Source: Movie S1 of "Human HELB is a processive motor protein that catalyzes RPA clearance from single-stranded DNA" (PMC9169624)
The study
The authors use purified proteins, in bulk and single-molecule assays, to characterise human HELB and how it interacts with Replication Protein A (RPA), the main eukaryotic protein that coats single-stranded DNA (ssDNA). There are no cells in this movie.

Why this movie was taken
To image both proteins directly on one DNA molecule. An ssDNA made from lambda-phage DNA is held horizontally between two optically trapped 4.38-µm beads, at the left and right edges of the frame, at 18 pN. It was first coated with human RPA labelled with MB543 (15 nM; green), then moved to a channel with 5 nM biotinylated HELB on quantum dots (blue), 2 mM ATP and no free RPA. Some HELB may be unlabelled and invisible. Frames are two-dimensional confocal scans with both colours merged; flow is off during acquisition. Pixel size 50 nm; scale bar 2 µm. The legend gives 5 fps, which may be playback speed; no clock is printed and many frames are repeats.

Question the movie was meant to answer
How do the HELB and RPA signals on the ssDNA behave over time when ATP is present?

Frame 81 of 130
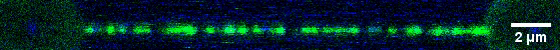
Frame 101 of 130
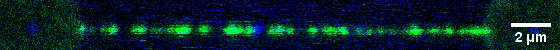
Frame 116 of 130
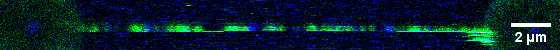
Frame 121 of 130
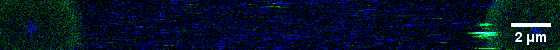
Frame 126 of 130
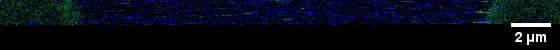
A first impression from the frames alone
The tether fails at or near the bead HELB travels toward, after a HELB-driven patch has reached it. Seen: the HELB-associated RPA patch reaches the near bead by about frames 97-108. The strand then fails during the frame 116 scan, and RPA and HELB signal remain only at the far bead. Known: some superfamily 1 helicases moving 5' to 3' can displace streptavidin from a biotinylated 3' end. Inference: if the near bead holds the 3' end, HELB arriving there could have ejected the biotin linkage instead of the strand breaking by photodamage. The notes considered only photodamage or attachment failure under tension. This is one event, so the link is only a hypothesis.

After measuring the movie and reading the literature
DNA strand lost near the helicase's destination bead
In one movie, a stretched DNA strand snapped or came loose near the bead that the helicase HELB was walking towards; this followed one of two visible HELB arrivals and not the other, and a strand without ATP also failed, so the cause is untested.

What could not be tested comes first. Deciding whether HELB caused this loss needs tether survival by end, with and without ATP, at matched laser dose, on DNA of known polarity. The paper has one other movie-like source only: published kymographs. Its no-ATP, human-RPA control came out against a translocation-specific cause, because that tether also failed, at about 103 s, leaving signal on one bead.

What is seen, in one event: the file holds 26 real scans, each shown five times. RPA, then a labelled HELB, reaches the left bead edge; HELB arrives at scan 22. Midway through scan 24 the strand disappears within about one line of the raster, a streak sweeps right, and a flickering clump remains at the right bead. In the next scan green at the right edge is far above background (47.6 against 24.3 +/- 1.9), while at the left it is not distinguishable (29.0 against 25.8 +/- 2.8). The strand was lost at or within a couple of micrometres of the bead HELB approached. Residual HELB is clear in scan 24 but weak in scan 25.

The count of arrivals does not favour a causal link. Two labelled HELBs reached that edge. One preceded loss by about two scans; the other arrived by scan 7 and the tether lasted about 17 more scans. Unlabelled motors add uncounted arrivals.

The mechanism is reasonable and already in the paper. HELB removes streptavidin from 3' but not 5' biotin in bulk, and the authors attribute lost magnetic-tweezers beads, 7 of 15 time courses, to the motor disrupting the biotin-streptavidin bond. What is left as new is only which bead keeps the DNA.

Counting the movie, seven +ATP losses are displayed. Origin-bead residue alone is clear in two, the movie and S2E. Fig. 6C is mostly origin-side but leaves a destination remnant, so that strand broke internally. Fig. 2E is insecure. S8C leaves signal on both beads. S8A and S9 cannot be scored. In S9 HELB signal sits near the 3' bead for more than 100 s before loss. On the other side, bare DNA without ATP survived about 220 s (S2F), longer than 2E and S2E, under unmatched conditions.

I favour ordinary strand or anchor failure (about 60%, inferred), with HELB ejecting the biotin at about 25% and a weaker 3' anchor at about 15%. The observation stands for this one tether; the cause is untested, and no claim is made for HELB tethers in general.

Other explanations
(a) HELB ejects the 3' biotin at the left bead, about 25%; untested here. For: bulk displacement from 3' not 5' biotin (Fig. 2A,B); authors' explanation for 7 of 15 lost magnetic-tweezers beads; loss soon after 1 of 2 labelled arrivals; origin-side residue in this movie and S2E, mostly in 6C, insecurely in 2E. Against: the other arrival; S8B one-sided loss without ATP; destination remnant in 6C and both-bead remnants in S8C; S9 3' pile-up; polarity unknown. Unlabelled motors make the true number of arrivals unknown and a coincidence likely.
(b) A weaker 3' anchor irrespective of HELB, about 15%. For: would give origin-side residue. Against: no data on biotins per end.
(c) HELB strips RPA and leaves bare ssDNA prone to breakage: untested, counted within the 60%.
(d) Splice or stage motion: excluded by the mid-scan loss, recoil streak and steady bead edges.

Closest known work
Nearest: PMC9169624 (source, opened). Same mechanism proposed for 7 of 15 lost beads, and bulk 3'-streptavidin displacement shown. Left as new: only the image of which bead keeps the DNA, in 1 movie event, uncontrolled.
PMC1684258 (opened at passages): several helicases displace streptavidin from biotinylated oligonucleotides; bulk.
PMC13404968 (opened at passages): HELB follow-up preprint, highly biotinylated handles and oxygen scavenger; no tether loss in passages found.
PMC4191378 (opened at passages): non-covalent anchors have limited, force-dependent lifetimes; no motor.
PMC13213944 (opened at passages): Pfh1 on ssDNA tethers; no ejection in passages found.

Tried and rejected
Splice or repeated-frame artefact: rejected. Bead displacement on force release: edge error 0.3-0.9 px is too large for the roughly 1 px expected; uninformative. Lifetime comparison: +ATP 44-61 s (2E, S2E, 6C) and 154-195 s (S8C, S9), no ATP 103 s and over 220 s; overlapping, few, selected, unmatched. My earlier 1-in-16 figure is withdrawn because 2 of its 4 events are not clean. Literature searches found no end-resolved imaging of tether ejection; openly licensed papers only.

